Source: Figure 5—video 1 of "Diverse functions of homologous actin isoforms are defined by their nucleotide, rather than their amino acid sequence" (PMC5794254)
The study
Β- and γ-actin are nearly identical proteins encoded by different genes. The authors use CRISPR/Cas9 to change five nucleotides of the mouse β-actin gene so that it encodes γ-actin protein, then examine the mice and the fibroblasts taken from them.

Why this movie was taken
It is the control for a scratch-wound assay comparing wild-type and edited cells. It shows unedited (wild-type) primary mouse embryonic fibroblasts, isolated from E12.5 embryos. A monolayer was scratched to make an "infinite" wound, with a single monolayer edge in view and open cell-free surface beyond it, and left to recover for 2 h before imaging. Single panel, phase contrast, 10X objective; no fluorescent marker, so grey levels do not report any protein. The matching figure labels its first and last frames 0 and 600 min; with 121 frames this works out to about 5 min per frame (our calculation). No clock or scale bar is printed in the frames.

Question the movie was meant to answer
What do control fibroblasts at the edge of a scratched monolayer do over time, and how does the area they cover change, if at all?

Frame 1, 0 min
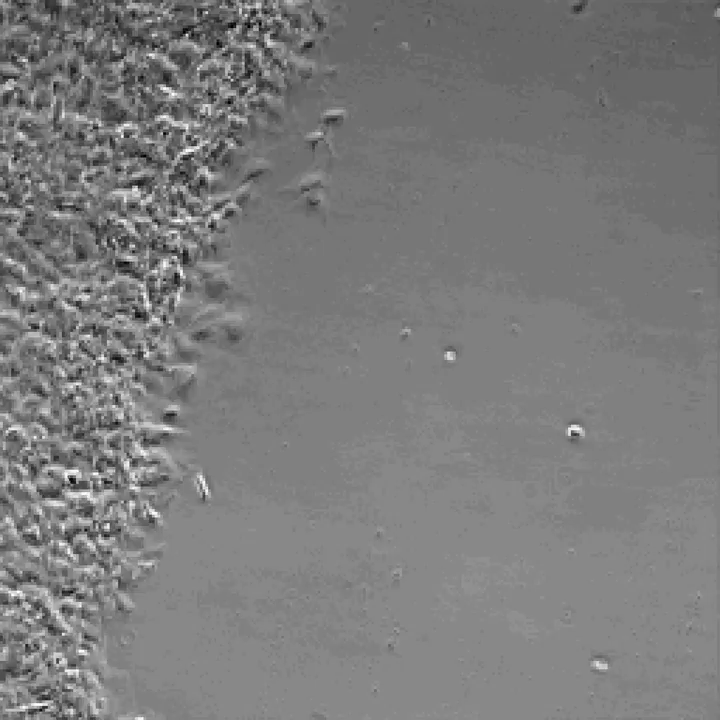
These wild-type mouse embryonic fibroblasts form a crowded sheet with one free edge, facing substrate that the scratch stripped of cells. Fibroblasts are mesenchymal, so they hold on to one another more loosely than epithelial cells do. Each crawls by polymerising actin into a thin lamellipodium at its front, gripping the matrix through integrin adhesions, and pulling its rear forward with actomyosin contraction. In a dense layer, contact with neighbours is known to restrain protrusion. A scratch removes that restraint on one side, which normally polarises edge cells toward the gap. Both β- and γ-actin feed this machinery, so this control sets the baseline for judging cells whose β-actin gene encodes γ-actin.

After 2 h of recovery, the edge cells already seem to be spreading: behind the margin, cells are packed into a rough, high-contrast texture, while several at the margin are flatter, fainter and drawn out into tapered processes pointing into the gap. The front is ragged, and a few cells lie just ahead of it, either early migrants or cells the scratch left behind. The few bright, rounded bodies farther out are probably detached or dying cells, or debris. One frame shows polarised shape but not movement, so whether the sheet advances is still open.

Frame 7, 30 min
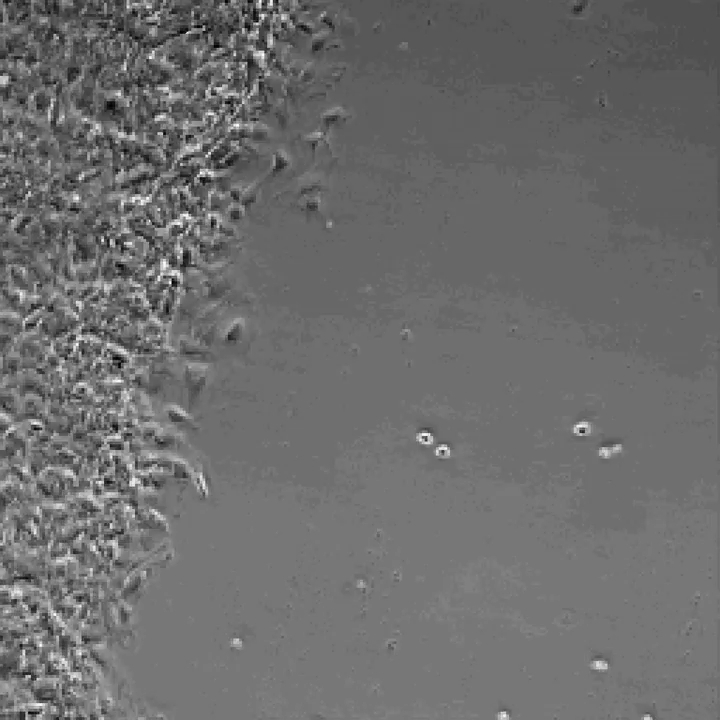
The edge cells are already gaining ground, mostly as individuals, although the whole front has moved out by only about half a rounded-cell diameter on average. In the upper part of the margin, one fibroblast shifts its body toward the gap over successive frames while a thin tail still links it to the sheet. This suggests its front is gripping and pulling before its rear adhesions let go. At the top of the margin, several spread cells also edge outward.

Lower down, a sheet cell sends out a curved arm that reaches a slender, bright-edged cell body already lying at the margin at 0 min; that body itself stays put. Beneath the arm, a very thin lamella spreads steadily over bare substrate by about one rounded-cell diameter, its edge just visible as a fine curved line. Actin-driven protrusion probably leads here, with body movement lagging while new adhesions mature.

The flattened cells already ahead of the front stay almost in place, so they are attached but not yet leading an advance. Deep in the sheet, cell texture rearranges without a clear outward flow.

The bright, rounded bodies in the gap mostly appear, vanish or shift abruptly, so they are probably loose cells or debris and should not count as covered area.

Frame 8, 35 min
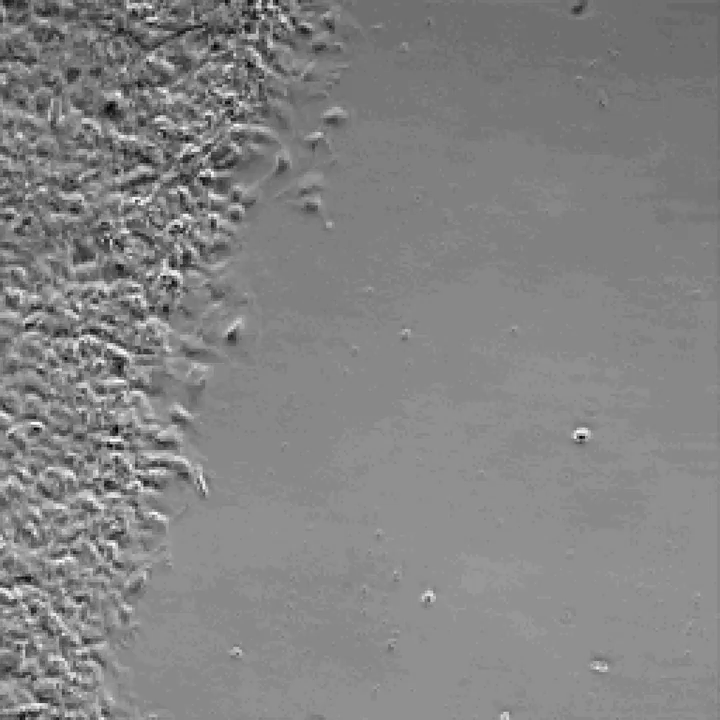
The edge fibroblasts hold their positions over these five minutes, a step too short for their slow crawling to show in the front as a whole. The upper-margin cell that had been moving outward stays nearly in place, with its thin tail still reaching back to the sheet, so its rear has not released. Lower down, the curved arm still touches the slender cell at the margin, and the flattened cells ahead of the front remain attached where they were. The fine edge of the lamella beneath the arm is easier to see here. Fibroblast crawling is typically slow, so a five-minute pause is probably ordinary: lamellipodia can extend and retract while adhesions mature, with little net gain for the cell body.

The sheet's texture changes together with the open background, which points to a focus or illumination shift, so it is not evidence that the packed cells rearranged; the earlier reading of interior rearrangement deserves the same caution. The paired rounded bodies have gone and another has appeared elsewhere, as expected of loose material, while one remains close to its earlier place and may be weakly attached.

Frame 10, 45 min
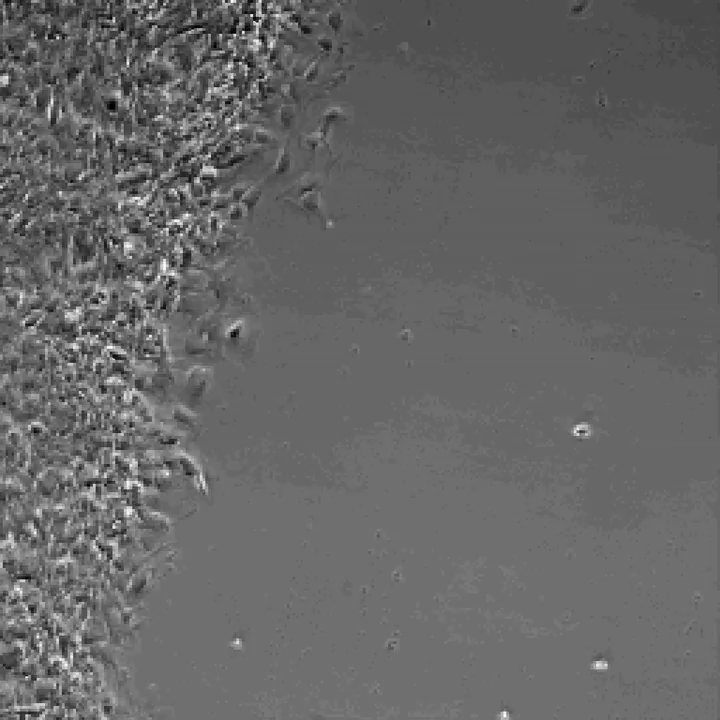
The edge fibroblasts remain anchored and spread, and their net gain over these ten minutes is too small to separate from a focus and illumination change at 45 min. That change sharpens cell outlines, so a single newly visible process is not proof of growth. The thin lamella beneath the curved arm is a better case: its edge can be followed from 0 min and now lies clearly farther out, so this flat sheet of cytoplasm really is spreading, probably by steady actin polymerisation at its rim. The tailed cell in the upper margin keeps its position and its link to the sheet, and the arm still touches the slender cell at the lower margin.

Just ahead of the upper front, two cells lie close together, one with a process reaching back toward the sheet and the other with one pointing into the gap. Neither moves much. They may be pulling on adhesions in opposite directions, or adhesion turnover may simply be slow; either way, being ahead of the sheet does not make them leaders.

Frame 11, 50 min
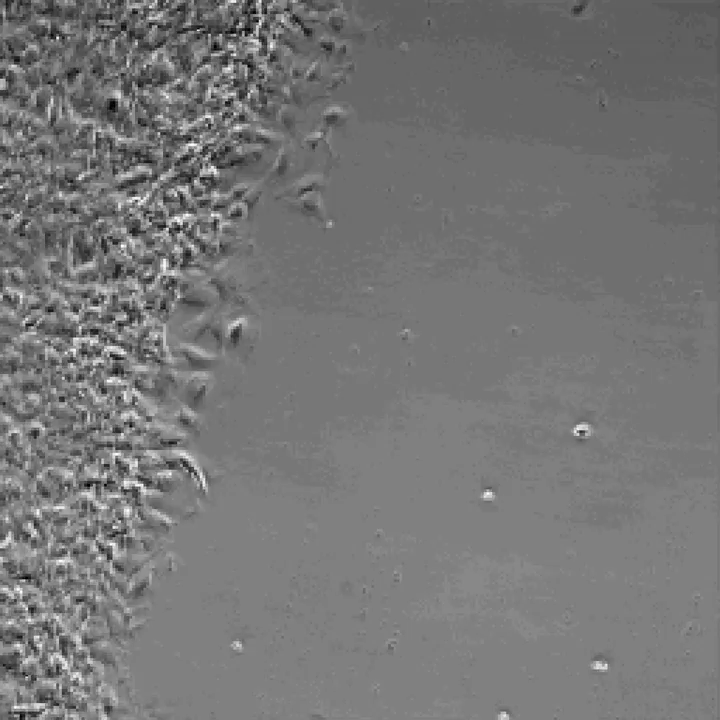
The edge fibroblasts keep their footholds over these five minutes, and the front does not measurably advance. The two neighbouring cells ahead of the upper margin still have processes pointing toward both the sheet and the gap, the tailed cell keeps its link, and the slender cell at the lower margin stays where it was, now joined by a bright curved arm from the sheet.

Midway along the margin, a cluster of flat, well-separated cells is now easier to make out, around one thicker, bright-edged cell. Because contrast and background changed again, this is better read as existing cells becoming visible than as rapid spreading. The thicker cell stays in place and looks slightly more elongated, too small a change to call migration. These cells probably cover substrate as thin lamellae, which phase contrast shows poorly, so the covered area may extend beyond the densely textured sheet.

Another rounded body has appeared in the gap, but several others stay put, so some have probably settled or weakly attached.

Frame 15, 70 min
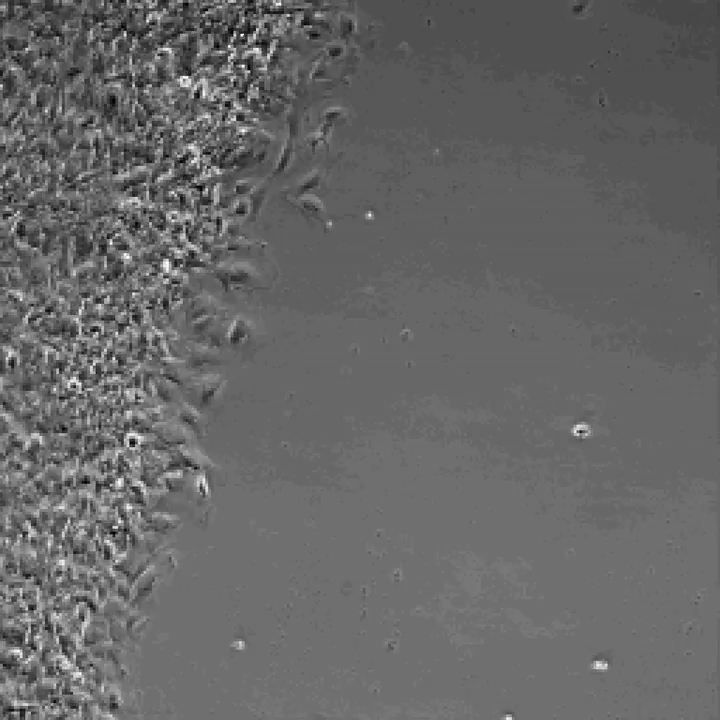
Edge fibroblasts now gain ground locally, and one shows the crawling cycle in order. Midway along the margin, just above the thicker cell, a broad, faint lamella spreads over bare substrate first; by 70 min a darker, thicker cell body has followed behind it. This supports protrusion leading and the body catching up, probably as actomyosin pulls against new adhesions. At the top of the margin the spread cells have also moved out, by well over one rounded-cell diameter since the start.

Lower down, the curved profile resolves into two cells. From 60 min its arm broadens into a flat, tapering lamella that passes outward beyond the slender body it had touched, while that body stays compact and in place. The arm has flattened and advanced; nothing shows a rear being retracted. The thin lamella edge beneath it also keeps spreading.

In the upper margin, the tailed cell and a second spindle now lie end to end along the margin, so their long axis is not aimed straight into the gap.

Two bright, rounded cells within the sheet could be rounding for mitosis, or dying or loose; no division is visible.

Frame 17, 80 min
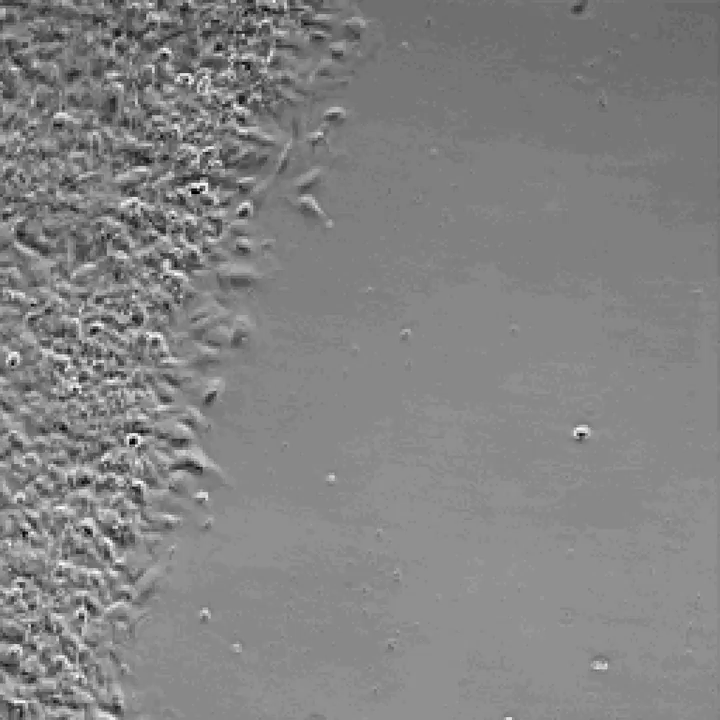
The edge fibroblasts mostly consolidate the ground they hold, with one clear local gain. At the lower margin, the tapering lamella that grew from the curved arm keeps its tip in place until 75 min, then by 80 min its process reaches about one rounded-cell diameter farther into the gap. That fits a fresh actin-driven protrusion; contrast changes in the same frame, so part of it may have been faintly present before. The lamella-bearing cell holds its outward position, and the thicker cell stays put while looking fainter, which could be flattening or focus.

The slender body beside the tapered cell gains a bright neighbour at 75 min; by 80 min only small bright bodies remain there. The slender cell may have rounded up, or it may have detached while a loose cell passed; nothing establishes division.

Within the upper sheet, a high-contrast rounded cell appears by 75 min and persists, possibly entering mitosis or dying. The other conspicuous rounded cell, lower down, remains undivided.

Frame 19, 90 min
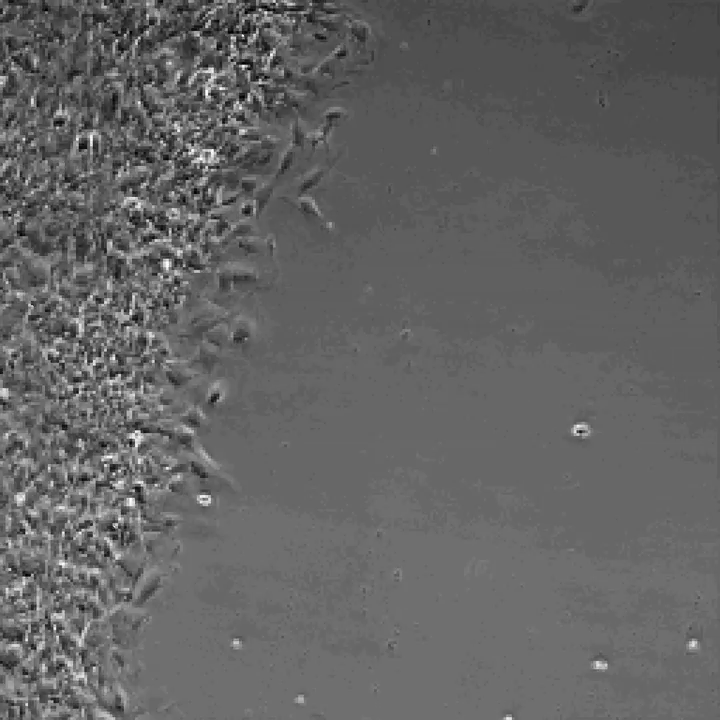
The edge fibroblasts extend existing processes while the front as a whole creeps, fastest at the top of the margin, where spread cells keep moving out. The tapered cell at the lower margin still holds its outward process at 85 min, and by 90 min the tip reaches slightly farther. Its persistence supports a real protrusion at 80 min, probably stabilised by new adhesions, though the latest gain is small and coincides with another focus and illumination change. The lamella-bearing cell holds its ground. The thicker cell is again compact and bright-edged, so its earlier fading was probably focus and not flattening.

The two spindle-shaped cells ahead of the upper margin remain end to end and distinct.

The rounded cells within the sheet lose their distinct outlines by 85 to 90 min, with no recognisable daughter pairs. They could have respread or drifted off, or be obscured by the focus change, so mitosis remains unsupported.

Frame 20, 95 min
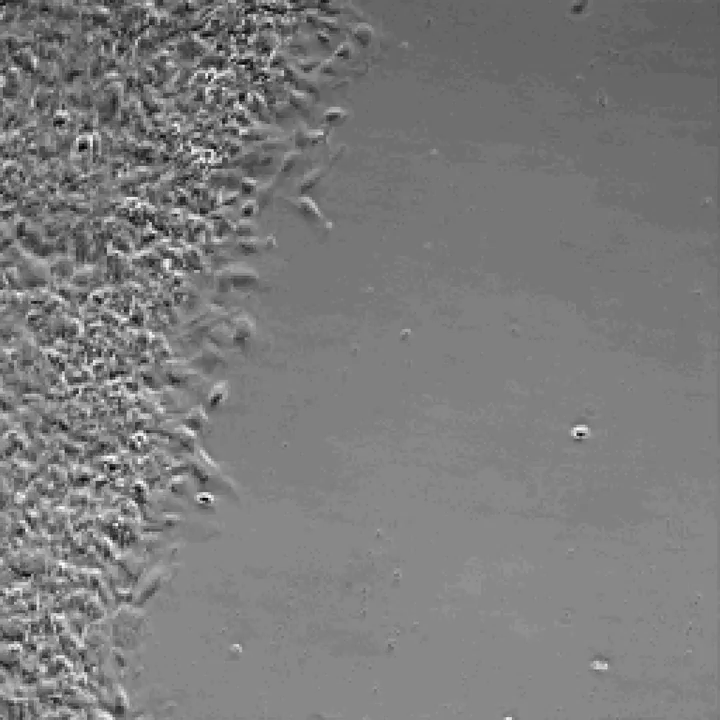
The edge fibroblasts hold their ground over these five minutes, with any advance of the front too small to see in one step. The lamella-bearing cell, the thicker cell below it and the elongated cells ahead of the upper margin all keep their places. The tapered cell's tip stays at about its 90 min reach, so that protrusion is not collapsing and is probably held by substrate adhesions. Focus and illumination shift again, so the fainter upper spindle and the coarser sheet texture are not evidence of retraction or rearrangement.

Two dark-centred, rounded bodies are clear in the upper sheet at 95 min, at places where they can also be traced at 90 min. They do not lie where the rounded cells of 70 to 80 min lay, so these are other cells that have rounded or come into focus, and the earlier ones remain unexplained. None has divided, which leaves slow mitosis, dying cells or loose cells resting on the layer.

The small rounded body beside the lower margin also stays put, suggesting that it has settled or weakly attached, while some others in the gap have gone.

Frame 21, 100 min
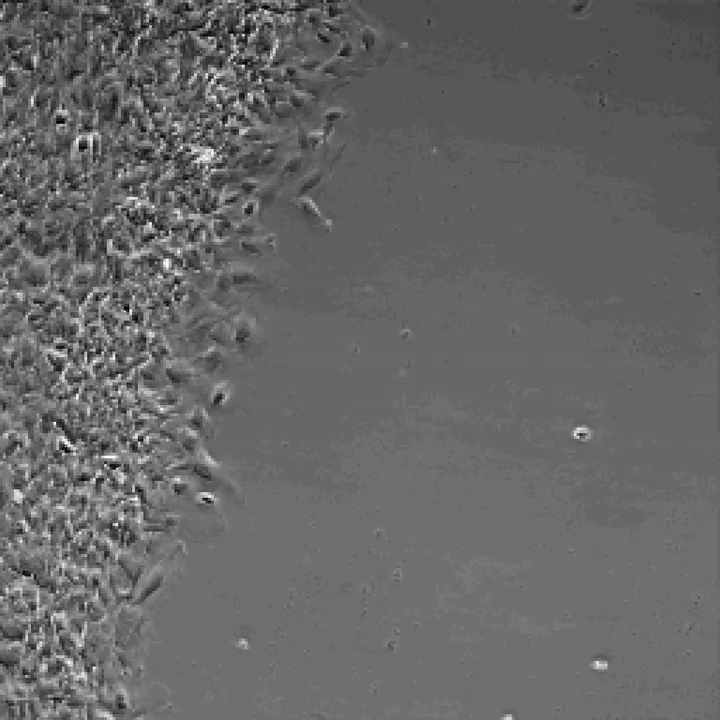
The edge fibroblasts keep their footholds in these five minutes, while the thinnest parts of the margin prove to have spread. The lamella-bearing cell, the thicker cell below it and the spindle-shaped cells ahead of the upper margin stay in place, and the tapered cell's tip barely changes. That persistence fits adhesions holding the protrusions while net body movement remains slow.

A faint, curved lamella edge is clear beneath the small settled body, and it lies farther into the gap than the same edge did at 70 to 75 min. Contrast alone could reveal an edge but not displace it, so this flat lamella has advanced. Phase contrast shows it poorly, which is why ground is gained here almost unseen.

Farther down, an elongated fibroblast shows a clearer thin process pointing obliquely into the gap, perhaps slightly longer than before; that gain is not secure, because focus and illumination changed again.

The two dark-centred, rounded cells in the upper sheet remain undivided and unmoved. Their state is still unresolved, since mitotic rounding in cultured fibroblasts can last longer than these intervals and dying cells can look similar.

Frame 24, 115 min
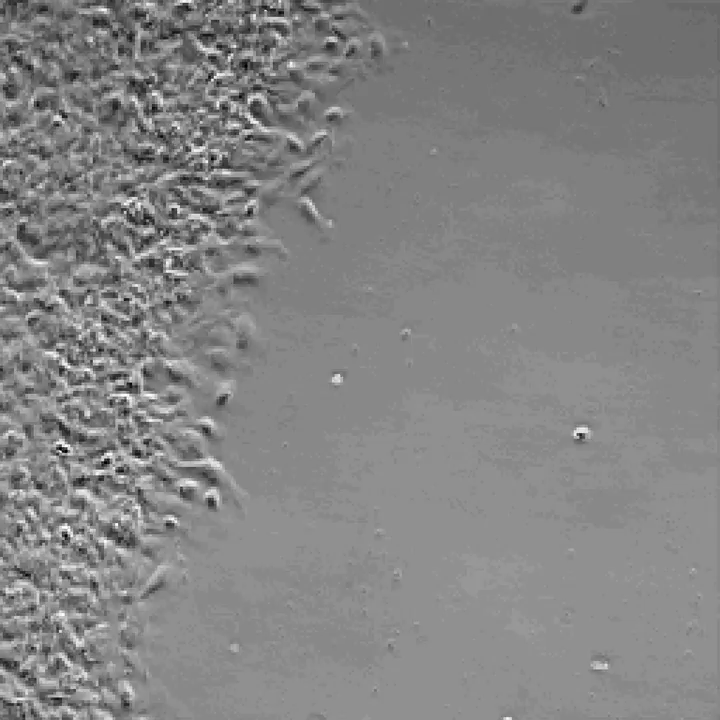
Several edge fibroblasts now gain ground in small steps, while much of the front holds. Just below the spindle-shaped cells, one fibroblast's process changes little by 105 min, then reaches farther into the gap at 110 and again at 115 min. This stepwise gain fits actin-driven protrusion secured by new adhesions. The tapered cell's tip also ends farther out, and the thicker cell and its neighbour shift slightly outward, while the settled bodies in the gap stay put, arguing against drift of the whole field. The lamella-bearing cell barely moves, so advance remains uneven from cell to cell.

The small body at the lower margin, which I called settled, also moves slightly outward and now looks like a rounded cell on or within the moving edge.

In the upper sheet, the larger dark-centred cell loses its outline progressively from 105 min, starting before the marked contrast change at 115 min. Respreading, detachment or death could explain this; no daughter pair supports division.

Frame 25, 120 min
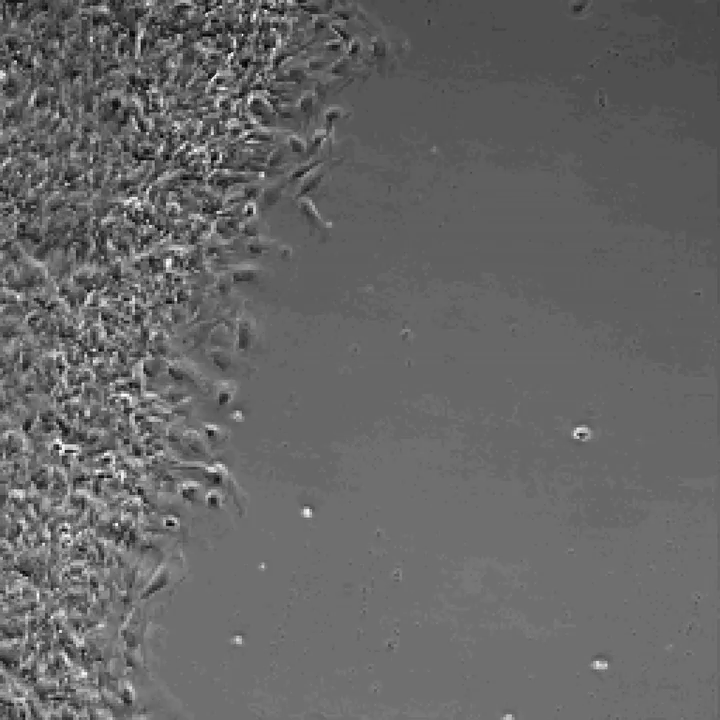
The edge fibroblasts mostly hold the ground gained by 115 min. The lamella-bearing cell, the thicker cell below it and the tapered cell's tip all keep their outward positions, as expected if substrate adhesions secure the protrusions between advances. A focus and contrast change sharpens the view, and the process below the spindle-shaped cells now ends in a small, dark-centred thickening. My stepwise-protrusion reading is therefore less certain: this could be a swollen tip or a separate small cell.

In the mid-lower sheet, a cell that has been compact and bright-rimmed since 100 min becomes two adjacent bodies within this interval. About 20 min of rounding followed by an abrupt split makes cytokinesis a good candidate, but a loose cell settling alongside, or fragmentation of a dying cell, could look similar. Daughters that stay paired and flatten would support division.

At the lower margin, the thin lamella still extends around and beyond the small rounded cell. The small bright bodies newly present beyond the front are probably loose material, not emigrants.

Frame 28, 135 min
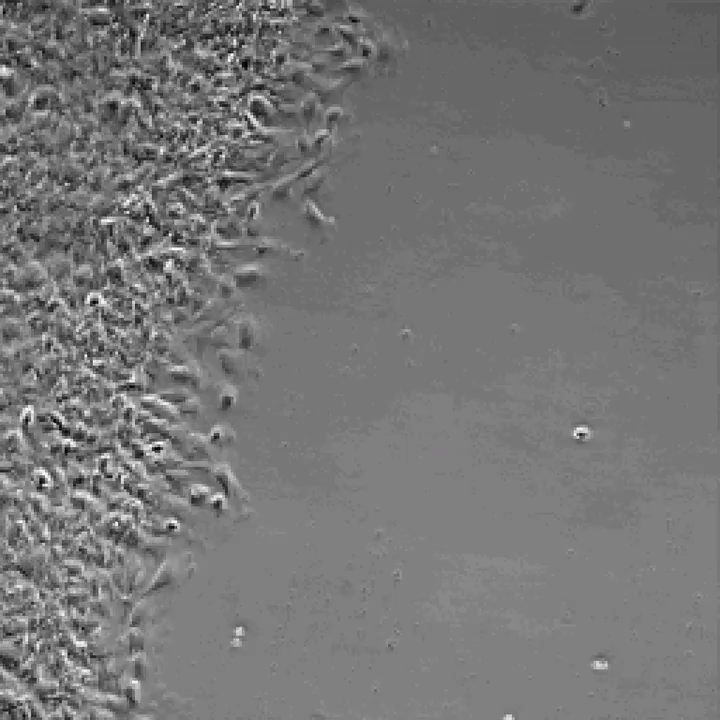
The edge fibroblasts creep outward in small steps, clearest where a thin process reaches into the gap below the spindle-shaped cells. Its tip advances through 130 min, then nearly holds at 135 min, still tethered to the sheet by a fine, straight strand. This favours a protrusion with a thickened tip over the separate small cell I considered, though a cell trailing a long tail remains possible. Just above it, a compact elongated cell shifts slightly outward, as do the rounded cells beside the tapered cell, while settled bodies in the gap stay fixed. The lamella-bearing cell barely moves, so advance is still cell by cell.

The paired bodies in the mid-lower sheet persist at 125 min and lose their bright rims by 130 min, leaving two dim profiles in the same place. Daughters flattening back into a crowded layer would fade in this way, so division stays open, though the profiles cannot be told from their neighbours for long. Other rounded, bright-rimmed cells appear in the sheet, two of them persisting nearby from 130 to 135 min. Their separation is probably too great for daughters to have crawled in five minutes. They may be entering mitosis, dying or resting loosely on the layer.

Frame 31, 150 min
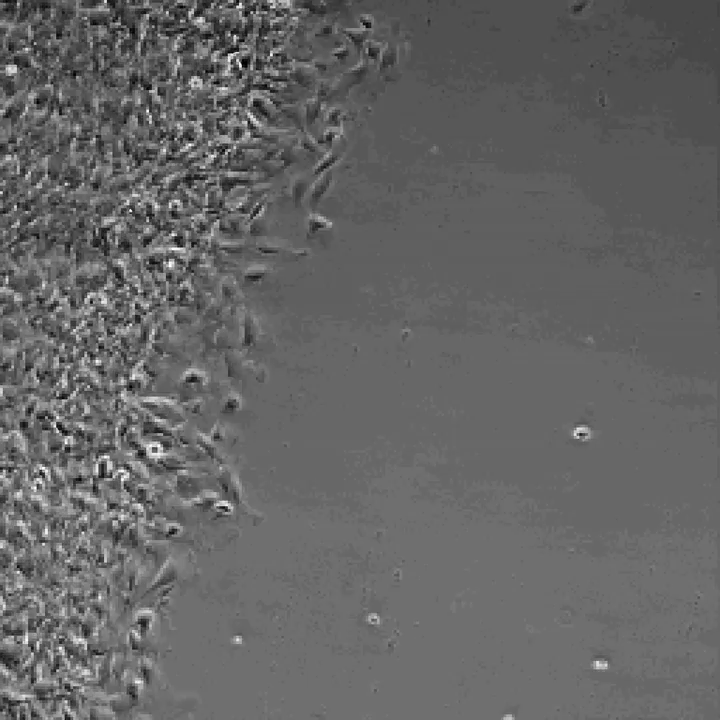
Behind the margin, one fibroblast changes from flat and elongated to compact and bright-rimmed between 140 and 145 min, staying that way at 150 min. It rounds almost in place, so it is probably losing spread area as adhesions release and cortical actomyosin contracts. This could be entry into mitosis, or a contractile phase of crawling. A cell at the lower margin also becomes thicker and bright-edged.

Deeper in the lower sheet, a rounded cell present since 130 to 135 min appears as two small adjacent bodies at 150 min. It is a good division candidate because the single rounded cell was followed first, for about 20 min, but contrast changes in that frame, and fragmentation is possible; flattening daughters are still needed.

At the front, the tapered cell's tip and the thin process above it each creep slightly farther out, and the upper front moves out too, while settled bodies stay fixed. The lamella-bearing cell holds. Covered ground grows by about 1% of the field in 15 min, most of it thinly spread edge rather than translocated bodies.

